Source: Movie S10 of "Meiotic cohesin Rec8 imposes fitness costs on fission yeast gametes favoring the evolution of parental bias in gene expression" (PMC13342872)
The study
The authors use the fission yeast Schizosaccharomyces pombe, whose P- and M-type gametes look alike, to ask whether the two partners contribute differently to the zygote. They combine live imaging, genetics and modelling, with a focus on Rec8, a meiotic cohesin subunit.

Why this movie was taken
It follows Rec8 in individual cells of a mating mixture. The cells are homothallic wild type (one strain produces both P- and M-gametes). Three panels, left to right: brightfield (gray); endogenous Rec8 tagged with sfGFP (green); cytosolic mTagBFP2 (blue) driven by the M-gamete-specific mam1 promoter. Blue is used to tell mating type, and its mixing between cells reports the time of fusion. Faint green dots and strings are background, most likely mitochondria. Yellow dashed lines outline three cells of interest, labelled P, P and M. The printed clock (hr:min) runs from 00:00 to 04:00, relative to the start of the timelapse. Scale bar 2 µm.

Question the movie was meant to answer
In which of the outlined cells, if any, does Rec8-sfGFP signal appear, when, and what happens to each of these cells with respect to fusion?

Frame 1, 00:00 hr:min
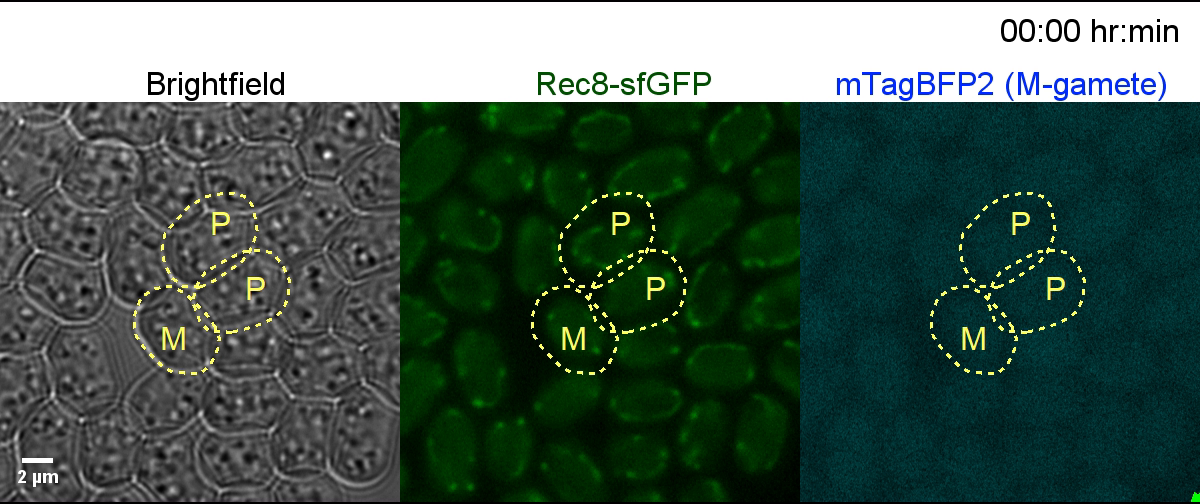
Fission yeast cells starved of nitrogen leave the mitotic cycle and differentiate into haploid P- or M-gametes, which exchange pheromones, grow toward each other, dissolve the walls between them and fuse. Their nuclei then merge, and the diploid zygote normally enters meiosis and makes spores. Rec8 is the meiotic cohesin subunit that holds sister chromatids together and supports recombination, so a working pool should sit on chromatin and appear as a filled nuclear signal. In the textbook view, the meiotic programme is fully unleashed only after fusion, when P and M factors combine in one cytoplasm; the movie tests whether Rec8 can appear earlier, and in which partner.

At the start, the outlined M cell lies against both P cells, so two potential partners could compete for it. All three are still separate, walled cells. None shows a nuclear Rec8-sfGFP signal: there are only peripheral dots and strings, shared with the neighbours and most likely mitochondrial background. The mam1-driven mTagBFP2 is no brighter in the M cell than elsewhere, so the M-specific programme has not yet produced detectable reporter, and the M label presumably rests on later frames. These cells are probably at an early stage of sexual differentiation, before strong pheromone signalling.

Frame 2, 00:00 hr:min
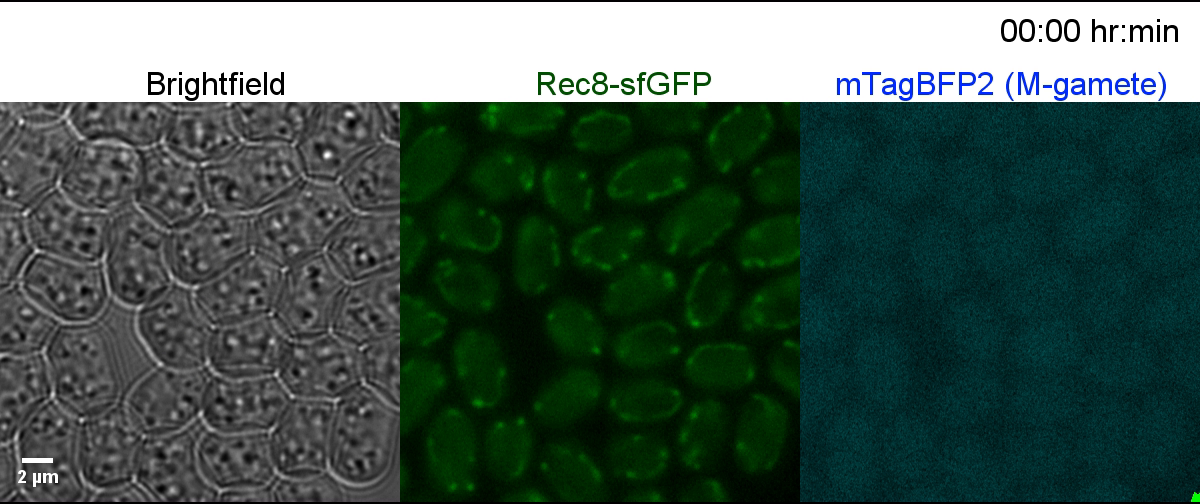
The gametes have not visibly changed: the clock still reads 00:00, and only the outlines have gone, giving a clear view into the three cells. The M cell and both P cells hold a dim, even haze with dots and short strings along the cell edge, and none has a filled nuclear patch of the kind chromatin-bound Rec8 should give. Unoutlined neighbours show the same pattern, which fits mitochondrial tubules lying under the cortex, probably autofluorescent, rather than Rec8 made in one mating type.

All cells also share the same faint mTagBFP2-channel level, so mam1 promoter output is still below detection and the future M cell cannot yet be told from its P neighbours. Walls still separate the three cells in brightfield, with no obvious mating projection. This is the pre-fusion baseline: any later nuclear Rec8 must rise above this haze, and its timing can be compared with mTagBFP2 mixing.

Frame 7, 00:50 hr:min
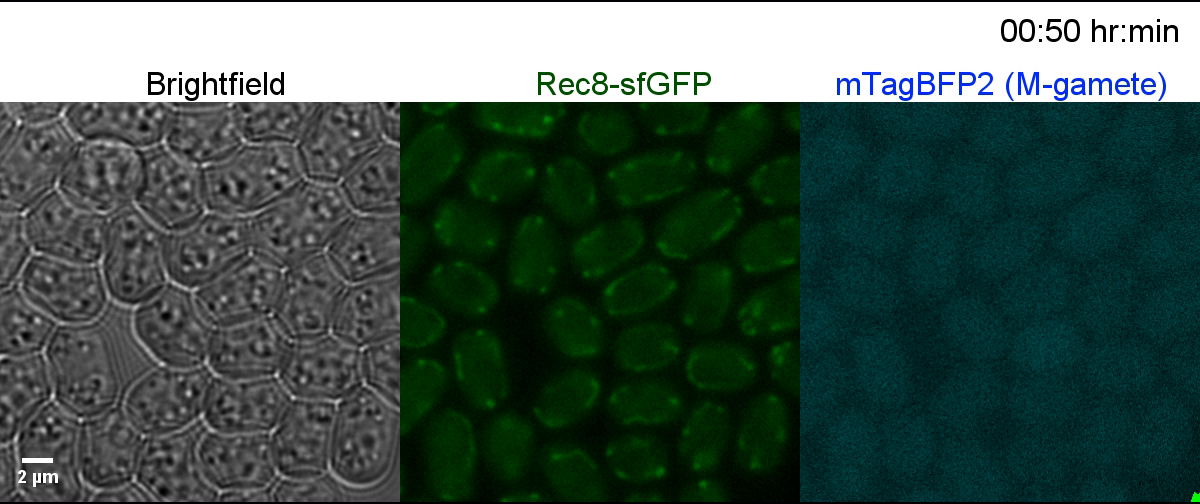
The gametes stay separate and pre-meiotic through these 50 minutes. No cell, whether P, M or an unoutlined neighbour, gains the filled nuclear patch expected of chromatin-bound Rec8. The peripheral dots and strings do rearrange within each cell from one time point to the next, some joining into longer arcs along the cortex and others breaking up, with no lasting gain. Such remodelling in every cell suits a mitochondrial network that moves and passes through focus, which supports reading it as background rather than as a mating-type-specific Rec8 pool.

The first hint of M identity may be appearing, but not in the outlined trio: by 00:40–00:50 an unoutlined cell that touches both the outlined M cell and the lower P cell is marginally above its neighbours in mTagBFP2. This could be early mam1 promoter output, but it is close to noise and needs to keep rising to count. The outlined M cell is still no brighter than the P cells. Brightfield still shows intact walls between cells and no clear mating projection, so nothing indicates fusion.

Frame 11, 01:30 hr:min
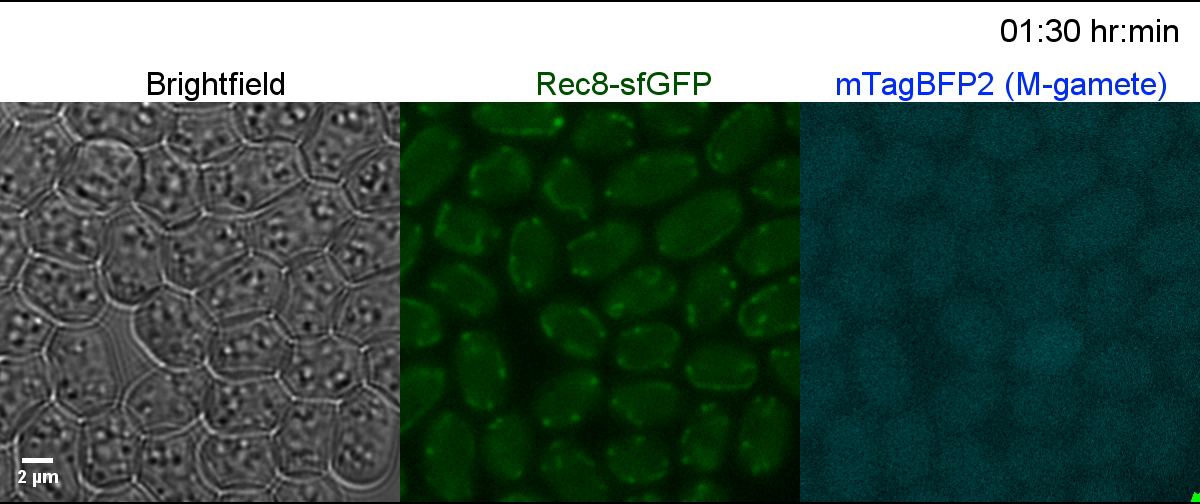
The M-specific programme now appears to be switching on in one gamete. The unoutlined cell beside the outlined M and lower P cells, marginally above its neighbours at 00:50, stays the strongest in mTagBFP2 at each later time point and stands out modestly by 01:30, which strengthens the reading of early mam1 promoter output. Its slow rise probably reflects gradual transcription, translation and fluorophore maturation as starvation and pheromone signalling build. The outlined M cell has not yet risen beyond the spread of the other cells, so the two M-gametes are not in step. The reporter stays within its cell and brightfield still shows walls around it, so its cytoplasm has not mixed with a partner's.

Rec8 is not yet present in any gamete. Most of the signal remains the shifting cortical strings of the presumed mitochondrial background. At 01:30 the lower P cell holds a faint rounded patch, but it is no brighter than similar patches in other cells and all cells look slightly brighter at this time point, so mitochondria are the likelier source; nuclear Rec8 would have to persist and brighten.

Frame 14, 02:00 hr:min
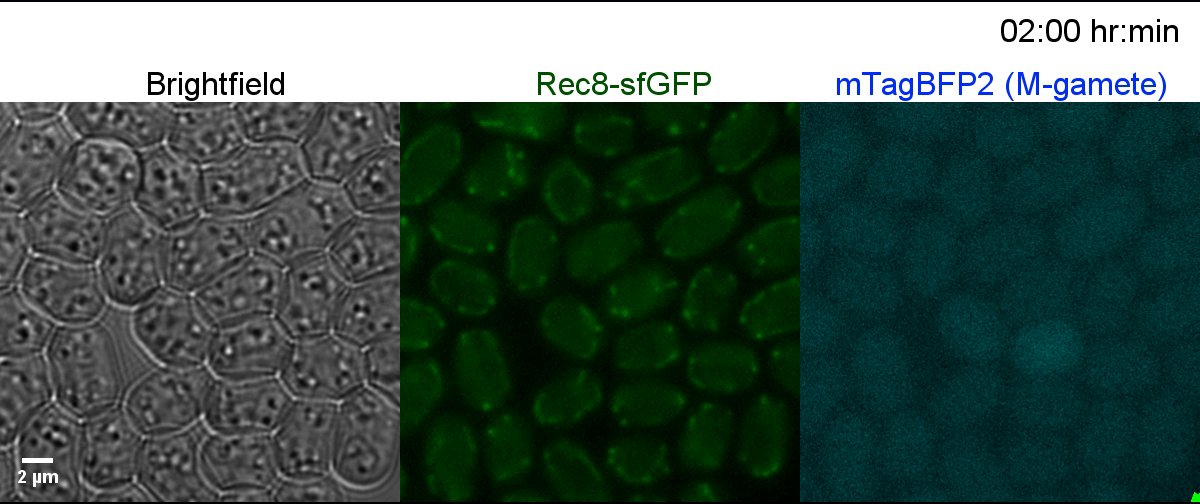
The M-programme keeps building in the same unoutlined gamete. It is now clearly the strongest cell in mTagBFP2, having stayed above its neighbours at every time point, so this is real mam1 promoter output rather than noise. The outlined M cell, which touches it, has also edged above the rest by 02:00. This is probably a second M-gamete starting later, as expected if cells differentiate asynchronously, and it gives the first support in the movie for the M label. Leakage through a fusion pore is less likely, because the stronger cell has not dimmed, the two levels remain unequal, and brightfield still shows a wall between them. The second rise is small and needs to continue. Neither P cell gains the reporter.

Rec8 still does not appear in any gamete. The rounded patch seen at 01:30 in the lower P cell did not last: that cell now holds only scattered dots, so the patch was probably mitochondrial material passing through focus. Cortical strings keep rearranging in all cells, with no nuclear accumulation. M identity therefore becomes detectable before either Rec8 or fusion does.

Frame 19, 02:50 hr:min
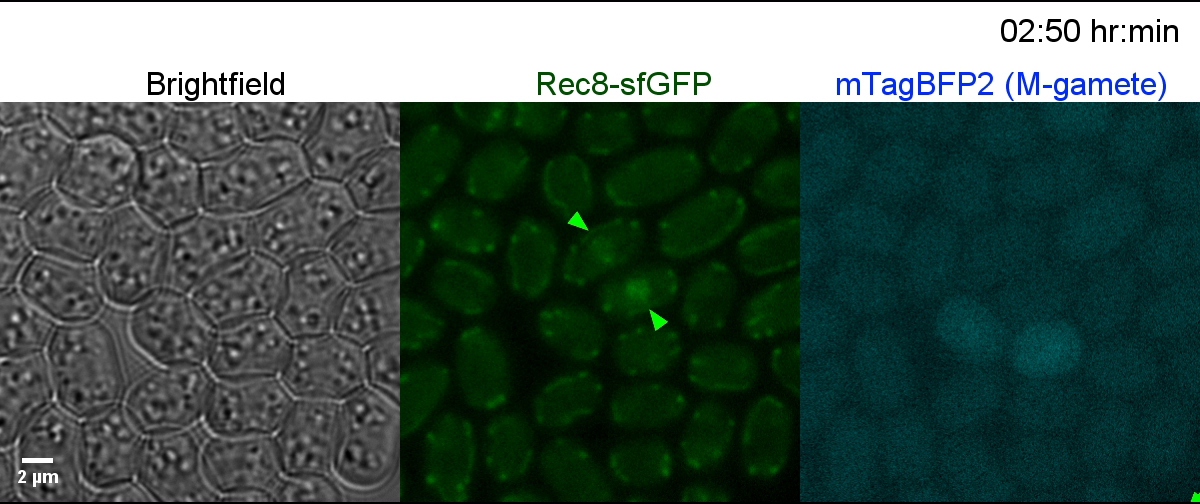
Rec8 now accumulates in the nuclei of both outlined P-gametes, and it does so before fusion. In the lower P cell, which touches both M-gametes, a faint central patch at 02:40 becomes a filled, roughly nucleus-sized signal by 02:50, unlike the shifting mitochondrial strings. The upper P cell gains a dimmer, more diffuse patch only at 02:50, so that one still needs to persist; the authors' arrowheads mark both.

Meanwhile the upper P cell lengthens: from about 02:20 its end facing the outlined M cell extends by roughly half a micrometre, probably a short mating projection growing toward that partner. It is thus responding to pheromone while making Rec8.

Neither P cell has risen in mTagBFP2 and walls remain visible in brightfield, so there is no sign that M cytoplasm has entered and triggered Rec8. Part of the meiotic programme probably starts in P-gametes themselves, perhaps through pheromone signalling that raises rec8 transcription or relieves Mmi1-dependent removal of its mRNA, which the movie cannot distinguish. The outlined M cell has kept rising in mTagBFP2, and neither M cell shows nuclear Rec8.

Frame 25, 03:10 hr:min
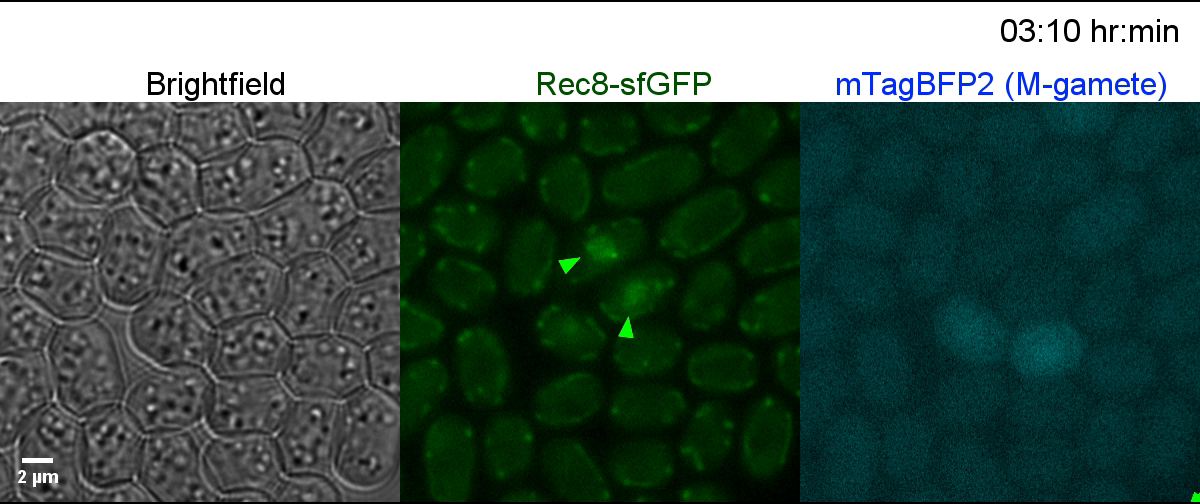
Both P-gametes now hold nuclear Rec8 while still unfused, so the second, tentative case from 02:50 is confirmed. In the upper P cell, the diffuse patch becomes a compact, filled nuclear signal by 03:00 and is brighter still at 03:10. This rise over about 20 minutes suggests continuing synthesis and nuclear import, with Rec8 probably loading onto chromatin. A bright dot at the patch's edge at 03:10 might be a Rec8-rich chromatin region or an overlying mitochondrial dot. The lower P cell keeps its Rec8, but the patch looks softer and broader at 03:10, which a nucleus shifting out of focus could explain; loss of Rec8 is not established.

Neither P cell gains mTagBFP2, both M cells retain theirs, and walls remain, so P-gametes appear to make Rec8 without M cytoplasm. The dimmer M cell shows a faint central haze at 03:10, far weaker than in the P cells. Mitochondrial background is as likely as Rec8 there unless it persists.

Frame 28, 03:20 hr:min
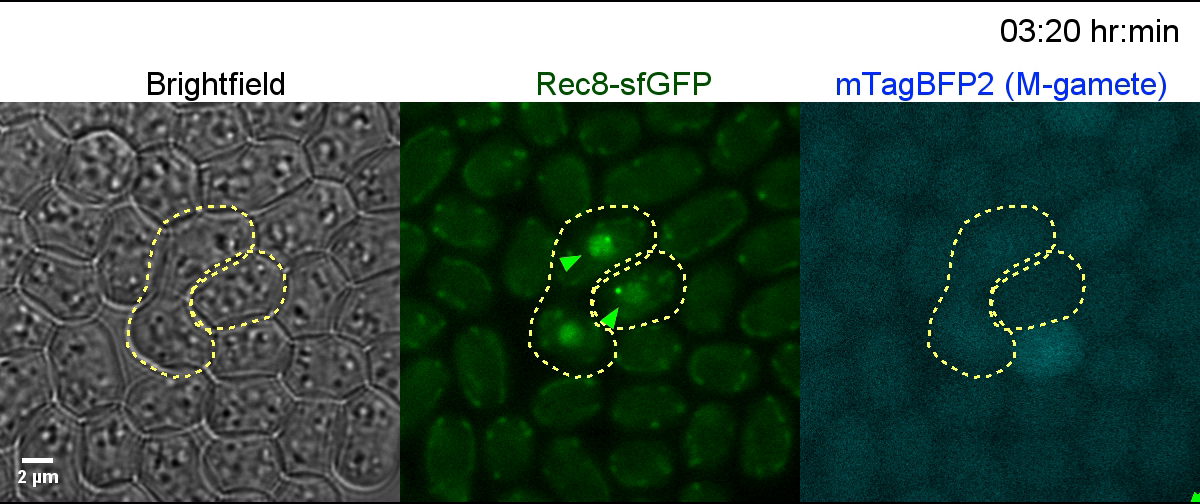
The upper P-gamete has fused with the outlined, dimmer M-gamete, while the lower P-gamete remains separate. The M cell's excess mTagBFP2 falls to about half as the upper P cell gains it, leaving both halves at a similar low level, as expected when a cytosolic protein dilutes through an open fusion pore; the unfused brighter M cell keeps its signal. In brightfield the wall between the partners is no longer seen as a continuous line. Fusion therefore falls between 03:10 and 03:20, about half an hour after Rec8 appeared in this P partner.

The M-derived nucleus now holds a compact Rec8 signal, up from an ambiguous haze at 03:10. Such a quick gain probably includes import of P-made Rec8 through the shared cytoplasm. The P nucleus also brightens rather than losing Rec8, so redistribution alone is unlikely to explain it and synthesis probably continues or accelerates. The two nuclei remain apart, so karyogamy has not occurred.

The unfused P cell retains its weak nuclear Rec8 without gaining mTagBFP2. A bright dot persists at the fused P nucleus and another appears beside the unfused one; clustered centromeres are possible, but unproven.

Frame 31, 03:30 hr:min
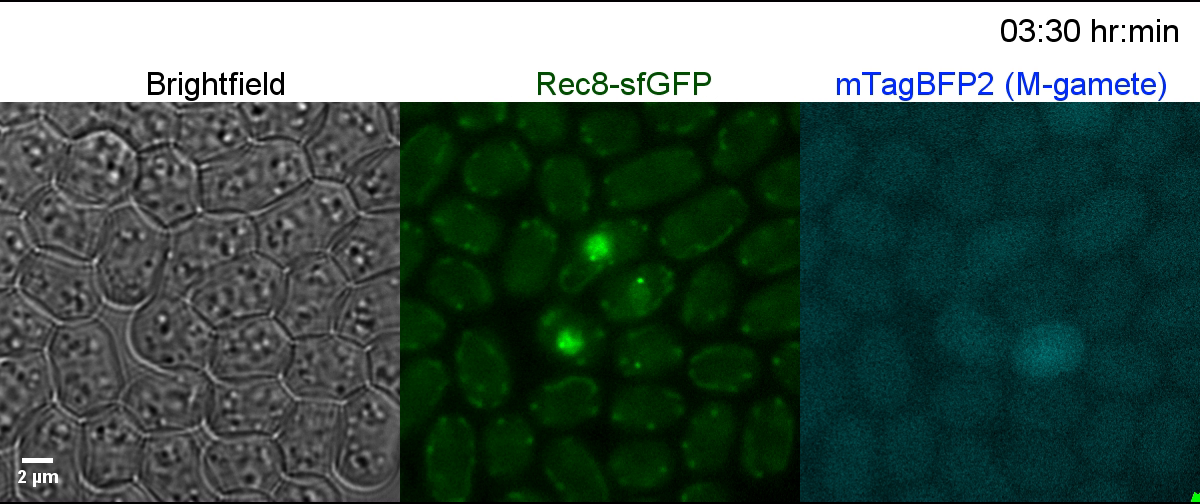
Fusion is followed by a further sharp rise in Rec8 in the zygote. Both nuclei brighten strongly within ten minutes, their combined signal roughly doubling, and the M-derived nucleus now matches the P-derived one in peak brightness, although its bright area is still somewhat smaller. The unfused P cell keeps only a weak nuclear pool, which argues against a general imaging change. Import of existing P-made Rec8 alone should not brighten both nuclei, so new synthesis probably contributes. In other work, joining P and M factors induces Mei3, which inhibits Pat1 kinase (PMC7815208) and so frees Mei2, which suppresses Mmi1 and lets meiotic mRNAs persist (PMC4077057); the movie does not test this route.

The two nuclei remain about as far apart as before, roughly 6 µm, so karyogamy has not occurred. mTagBFP2 stays at nearly the same level in each half as ten minutes earlier, so the cytoplasmic reporter had largely equilibrated soon after the pore opened. The unfused P cell's bright dot has shifted around its nucleus, compatible with a centromere cluster but equally with a mitochondrial dot. The brighter M-gamete still lacks nuclear Rec8.

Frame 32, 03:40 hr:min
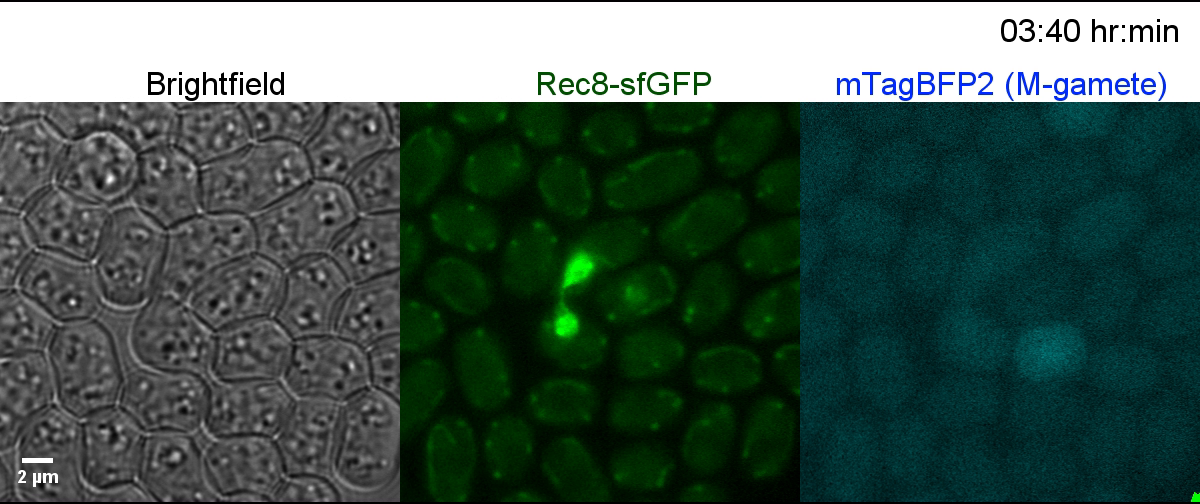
The zygote's two nuclei are now being pulled together, so karyogamy is under way about 20 minutes after cell fusion was first seen. Their Rec8-filled bodies have closed roughly 40% of the gap since 03:30, with the P nucleus travelling further. The P nucleus is drawn into a teardrop whose tip continues as a thin Rec8-sfGFP thread through the neck of the zygote to the shorter point of the M nucleus. Tips facing each other suggest force applied at one point on each nucleus. In other work, microtubules and the minus-end motors dynein and Klp2 pull nuclei together by their spindle pole bodies. The thread is probably stretched chromatin or nucleoplasm in a narrow bridge, perhaps through already joined envelopes, but envelope fusion is not resolved.

Rec8 is brighter again in both nuclei, consistent with continued synthesis, though compaction could add to it. The unfused P cell keeps its weak nuclear pool; its bright peripheral dot is gone, which weakens the centromere-cluster reading. The brighter M-gamete remains unfused, without nuclear Rec8.

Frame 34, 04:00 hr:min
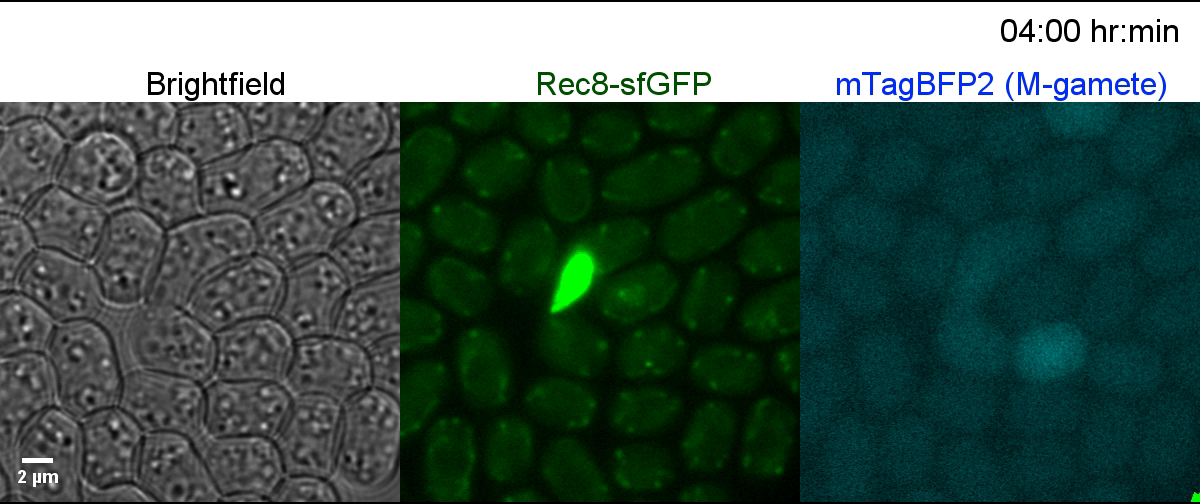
The zygote completes karyogamy as far as this movie can resolve. By 03:50 the thin bridge has widened into a neck and the M-derived lobe has shrunk while the P-side body has grown, so M nuclear contents are probably flowing or being pulled into a common nucleus. By 04:00 a single Rec8-filled teardrop remains, about 40 minutes after fusion was first seen. Its sharp tip points toward the M half, suggesting pulling at one point, probably the spindle pole body. In other work this shape typifies the horsetail nucleus, but one time point cannot show its oscillation.

Rec8 rises further, though its display is saturated, and merging and compaction may add to synthesis. mTagBFP2 hardly changes within the two halves but now fills the neck between them, which fits a widening fusion neck; in other work the neck expands after gamete fusion (PMC7815208).

The unfused P cell still has weak nuclear Rec8, again with a bright dot, and no mTagBFP2 gain; the unfused M cell has no nuclear Rec8. P-gametes thus start Rec8 before fusion, and strong accumulation follows only in the zygote.

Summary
Starved fission yeast differentiate into P- and M-gametes, which fuse, merge their nuclei and enter meiosis, where Rec8 cohesin acts on chromatin. No cell showed nuclear Rec8 or clear mam1-driven mTagBFP2 at 00:00. One M-gamete outside the outlined trio switched on the reporter first, modestly by 01:30; the outlined M cell followed from about 02:00 and was distinct by 02:50. From about 02:20 the upper P cell extended toward the outlined M cell, probably as a short mating projection. Rec8 then entered the nuclei of both P-gametes: the lower at 02:40–02:50, the upper at 02:50–03:00, while both remained walled and without an mTagBFP2 gain. The upper P and outlined M cells fused between 03:10 and 03:20, when M reporter spread to similar levels in both. Rec8 appeared clearly in the M-derived nucleus at 03:20 while the P nucleus also brightened, and their combined signal about doubled again by 03:30. The nuclei drew together by 03:40 and formed one Rec8-filled teardrop by 04:00, as the fusion neck widened. The lower P cell stayed unfused with a weak pool. Early P expression therefore precedes a much stronger zygotic phase, probably driven by combined P and M factors.

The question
Rec8 appears before fusion in both outlined P-gametes, in the lower by 02:50 and in the upper tentatively at 02:50 and clearly by 03:00. The outlined M-gamete shows no convincing nuclear Rec8 before fusion, only an ambiguous haze at 03:10. The upper P fuses with M by 03:20, and Rec8 then rises strongly in both nuclei; the lower P keeps weak Rec8 and remains unfused at 04:00. The movie answers clearly for these three cells. It answers only partly whether P-specific expression is general, because few cells are followed, ten-minute sampling limits timing, and faint M expression could hide in background.

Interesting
First, the P-gamete that made Rec8 earlier did not fuse, although it touched two M-gametes, and its pool stayed weak for over an hour. Rec8 onset may therefore reflect pheromone signalling rather than commitment to a partner. The sequence is clear, but from one pair. Scoring many P cells, including fusion-defective fus1 mutants, would test it.

Second, the M-derived nucleus gained Rec8 within ten minutes of fusion, while the P nucleus gained rather than lost signal. P-made protein or mRNA probably supplies the M nucleus at first, but redistribution alone is unlikely to suffice, so synthesis probably rises at once; I am moderately sure. Tagging rec8 only in the P or only in the M parent of a heterothallic cross, with faster imaging, would separate the sources.

Third, karyogamy looked asymmetric: the P nucleus moved about 2 µm and the M nucleus just over 1 µm by 03:40, and the M lobe shrank into a P-side body at 03:50. Pulling or nuclear flow may be polarised, but projection and zygote shape could mislead; confidence is low. Spindle pole body and envelope markers in three dimensions, across many zygotes, would test it.

